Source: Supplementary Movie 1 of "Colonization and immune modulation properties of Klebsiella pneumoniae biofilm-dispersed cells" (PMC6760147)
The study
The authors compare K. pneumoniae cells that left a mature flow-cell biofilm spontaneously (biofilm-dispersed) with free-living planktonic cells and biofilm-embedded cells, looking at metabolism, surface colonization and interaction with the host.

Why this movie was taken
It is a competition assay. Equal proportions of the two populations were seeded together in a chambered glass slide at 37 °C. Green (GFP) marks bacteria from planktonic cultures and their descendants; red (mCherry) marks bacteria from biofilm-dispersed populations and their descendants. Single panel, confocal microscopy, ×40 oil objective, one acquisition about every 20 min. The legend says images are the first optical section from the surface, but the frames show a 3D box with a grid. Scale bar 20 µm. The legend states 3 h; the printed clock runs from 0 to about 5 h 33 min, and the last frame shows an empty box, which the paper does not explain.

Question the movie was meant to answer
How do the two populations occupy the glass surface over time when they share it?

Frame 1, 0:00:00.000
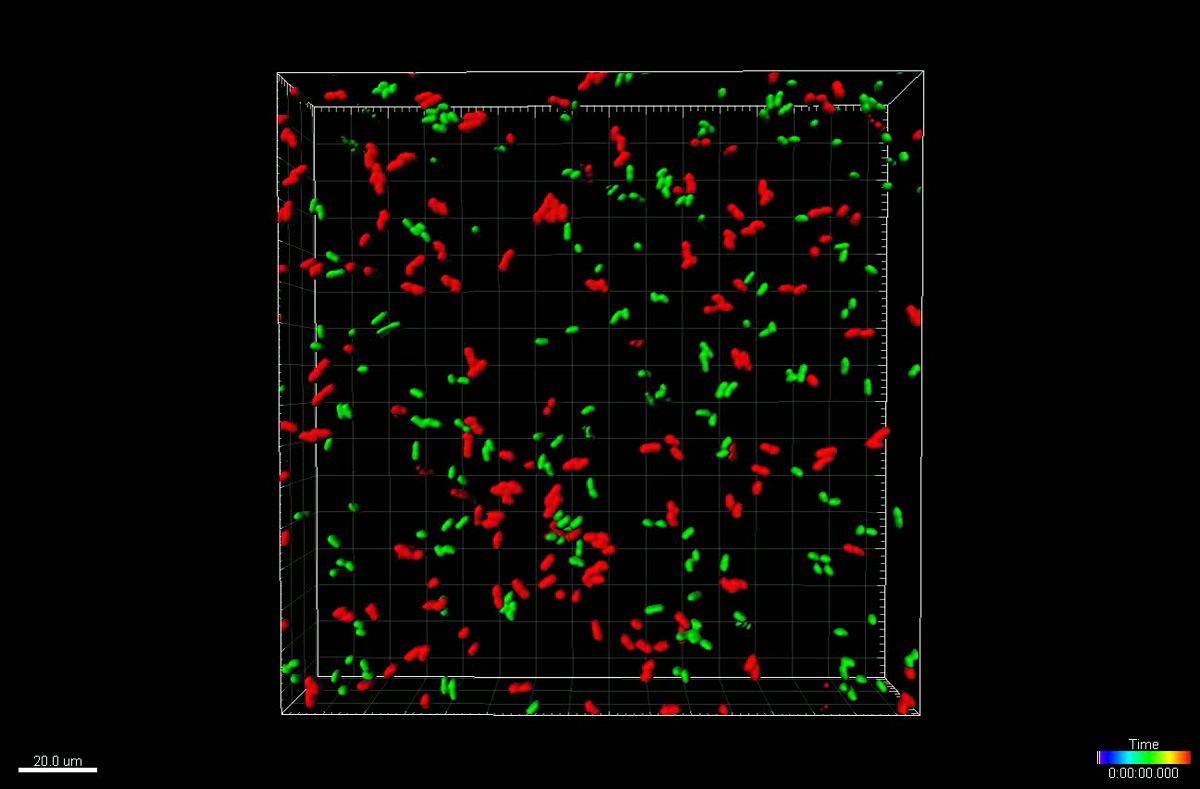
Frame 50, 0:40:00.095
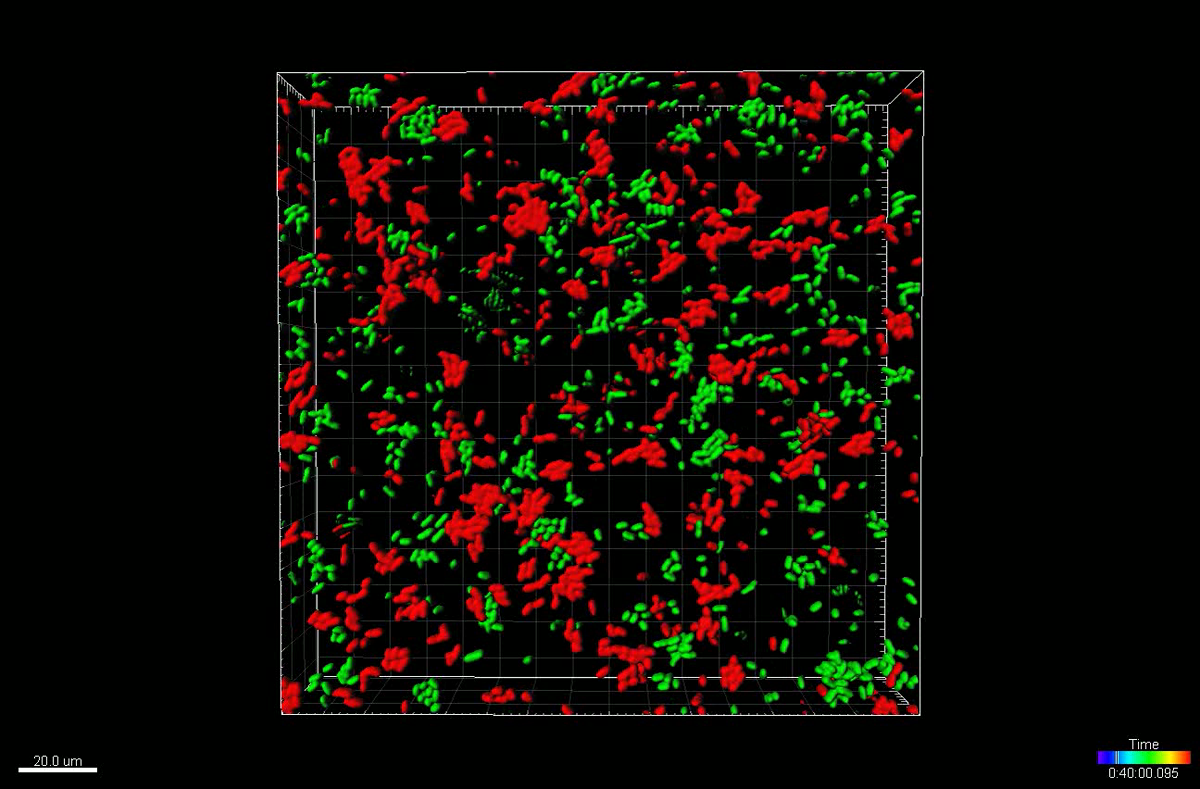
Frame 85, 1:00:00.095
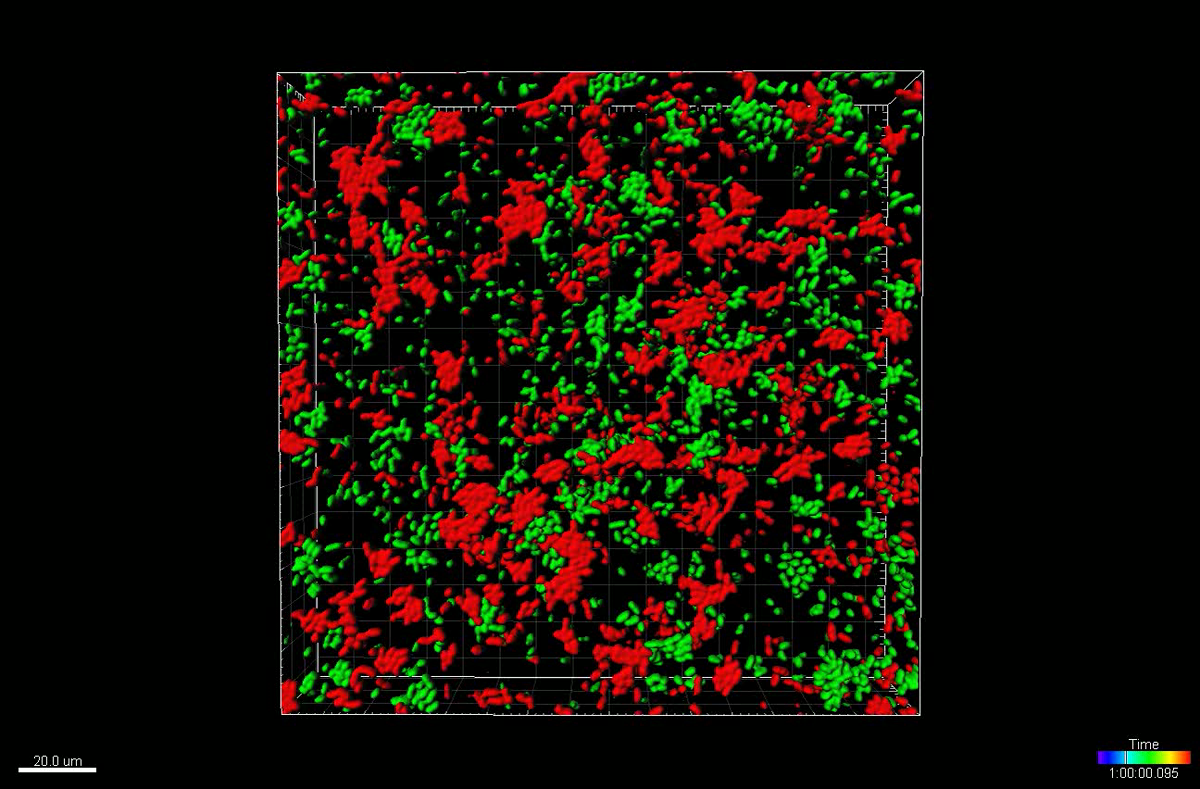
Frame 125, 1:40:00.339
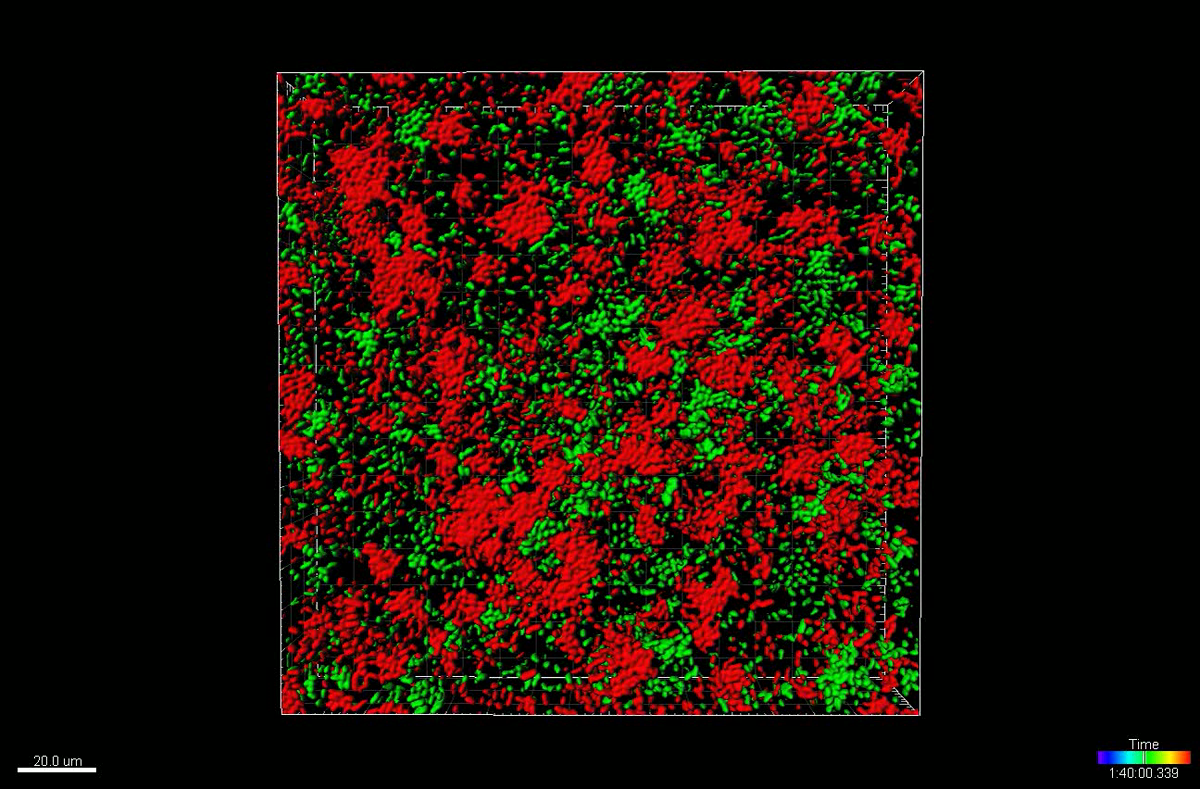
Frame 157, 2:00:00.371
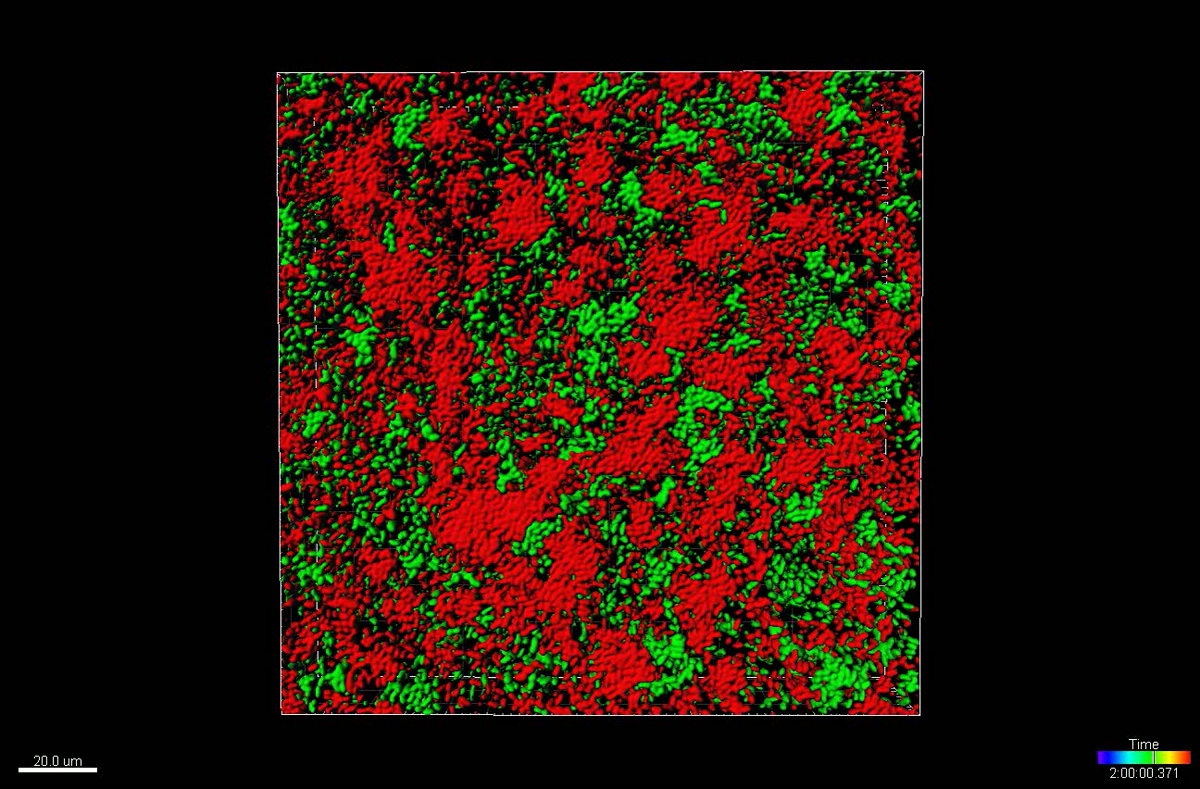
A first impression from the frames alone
The dispersed advantage appears after the visible size difference has faded. Seen: dispersed rods look larger at 0 h, but isolated ones are hardly longer than planktonic cells by 1 h. Over that hour both labels expand about 3.6-fold, and the cover ratio then rises from about 1.6 to 2.4 by 1 h 40 min. Inference: if the size difference marks the dispersed physiological state, the advantage belongs to descendants after one or more divisions. That would point to a trait inherited across divisions, such as surface adhesins or matrix, or to a trait that matters only under crowding. A label fitness cost, selected variants from the biofilm or a rendering change could produce the same delay.

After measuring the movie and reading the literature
Biofilm-derived clusters pull ahead before totals show it
In this one movie the area ratio between biofilm-derived and free-living bacteria stays flat for an hour and then jumps, but clusters of biofilm-derived bacteria already gain area faster from 20 minutes, and their larger look at the start is probably an effect of the red label or its rendering.

Red bacteria shed from a biofilm and green bacteria from liquid culture share a glass surface. The first reader saw equal expansion for an hour, then a red lead, and proposed an advantage belonging to descendants after a large-cell state has faded.

What was seen is there, in one field with ten time points. Cover rises 3.71-fold in red and 3.62-fold in green by 60 min; the ratio stays near 1.5-1.6 and reaches 2.45 at 100 min. Isolated red objects start 1.39 times longer and match green in length at 60 min, though not quite in area.

The inference fails in two places. First, size. Of 78 classed red isolates at 60 min, 60 are new, and these are the smaller ones; founders sit in clusters where cell size could not be measured. The starting difference may be the label: in the paper's same-lifestyle controls mCherry reads higher than GFP throughout the first hour, whichever the lifestyle (by eye), and single-label volumes of the two lifestyles coincide then. Both colours also shrink together.

Second, timing. Comparing clusters of equal size, I find no difference in attached growth at 0-20 min (51 of 100 red above the green median, p=0.93), but a red lead at 20-40 min (88 of 111) and 40-60 min (82 of 108), before the ratio moves and before the reported 50-55 min doubling time. Green compensates with more separate new cover, 0.29 against 0.20 of old cover. Chance merging and a thinner red mask do not remove this.

Several results limit this. Small-object survival does not favour red at 20-60 min. Raw object counts rise more in green, though red objects merge. Total volumes in the single-label experiment are equal to 60 min. The surfaces are rendered, cells are untracked, and objects share one field, so the balance is likely but not proven, and its cause is untested.

The paper already plots the delay and gives the ordinary cause: dispersed cells stick together while multiplying, planktonic progeny enter the supernatant, and the advantage needs new protein. Its replicate competition volumes show a milder change, about 1.75 to 2 within the first hour, so the movie's late step is exaggerated. Similar surface totals hiding different lineage retention are known in Pseudomonas. What remains is a modest detail of the first hour; inheritance across divisions is neither shown nor needed.

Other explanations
1. Advantage only in descendants, inherited across divisions (about 8%). For: flat cover ratio; no cluster difference at 0-20 min. Against: difference at 20-40 min, before one reported doubling time of about 50-55 min (Fig. 1b); isolated rods are mostly not founders. The trait can be newly made: adhesion is equal under chloramphenicol. Never tested directly.
2. Crowding (about 10% as sole cause). For: step at 80-100 min. Against: difference already when total cover is about 16-25%; same delay in separate chambers. May amplify.
3. Label cost (under 5% for the late step). Against: Fig. 3b uses GFP for both; Supp. Fig. 1 shows mCherry not gaining late, GFP is slightly ahead at 140 min. For: it probably explains much of the STARTING ratio near 1.5.
4. Rendering or occlusion (about 80% that it enlarges the late ratio, about 10% that it makes the whole step). Green cover falls after 120 min while the paper's planktonic volume rises. Eroding red by 1 px lowers the start from 1.48 to 1.09 and keeps the rise (1.23 to 1.72 at 60-100 min).
5. Selected mutants (about 5%): no sequencing in the paper.
6. Seeded aggregates (about 5%): cytometry, sonication and sedimentation argue against.

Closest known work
Nearest: PMC6760147 (source, opened): same assay, same delay, same retention explanation. Left over: only the first-hour split of cover in this one field.
PMC7042694 (opened at passages): P. aeruginosa PAO1 and PA14 have similar surface population rises with different division/detachment balances by lineage. Same logic; differs in species, strains rather than prior lifestyle, and single-cell tracking.
PMC4791964 (opened at passages): K. pneumoniae dispersed cells have a distinct transcriptome, closest to 7 h biofilm; passages read show no recolonization kinetics.
PMC11656770 (opened at passages): P. aeruginosa dispersed cells distinct within 30 min and probably for hours; cites greater attachment of dispersed cells; no lineages on glass in the passages read.
PMC8125057 (abstract only): comment on multigenerational surface memory.
PMC13076756 (abstract only): evolved K. pneumoniae biofilm variants.

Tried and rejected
Overlap between time points without drift correction: rejected, 16 px shift at 0-20 min. Isolated-object size as a founder marker: rejected, mostly new objects. Paired isolates: red area x1.33, 1.29, 1.29 per interval but only n=10, 8, 7, and green (n=19, 21, 28) x0.95, 1.09, 0.94; too few and selected, since divided cells drop out. Cell spacing in clusters: no usable peak, so cell size inside red clusters is unknown. Object counts as cell counts (red 127 to 293, green 137 to 470): rejected because red merges; taken literally they go against a red advantage. Small-object survival: does not favour red consistently before 60 min and chance overlap is high later.

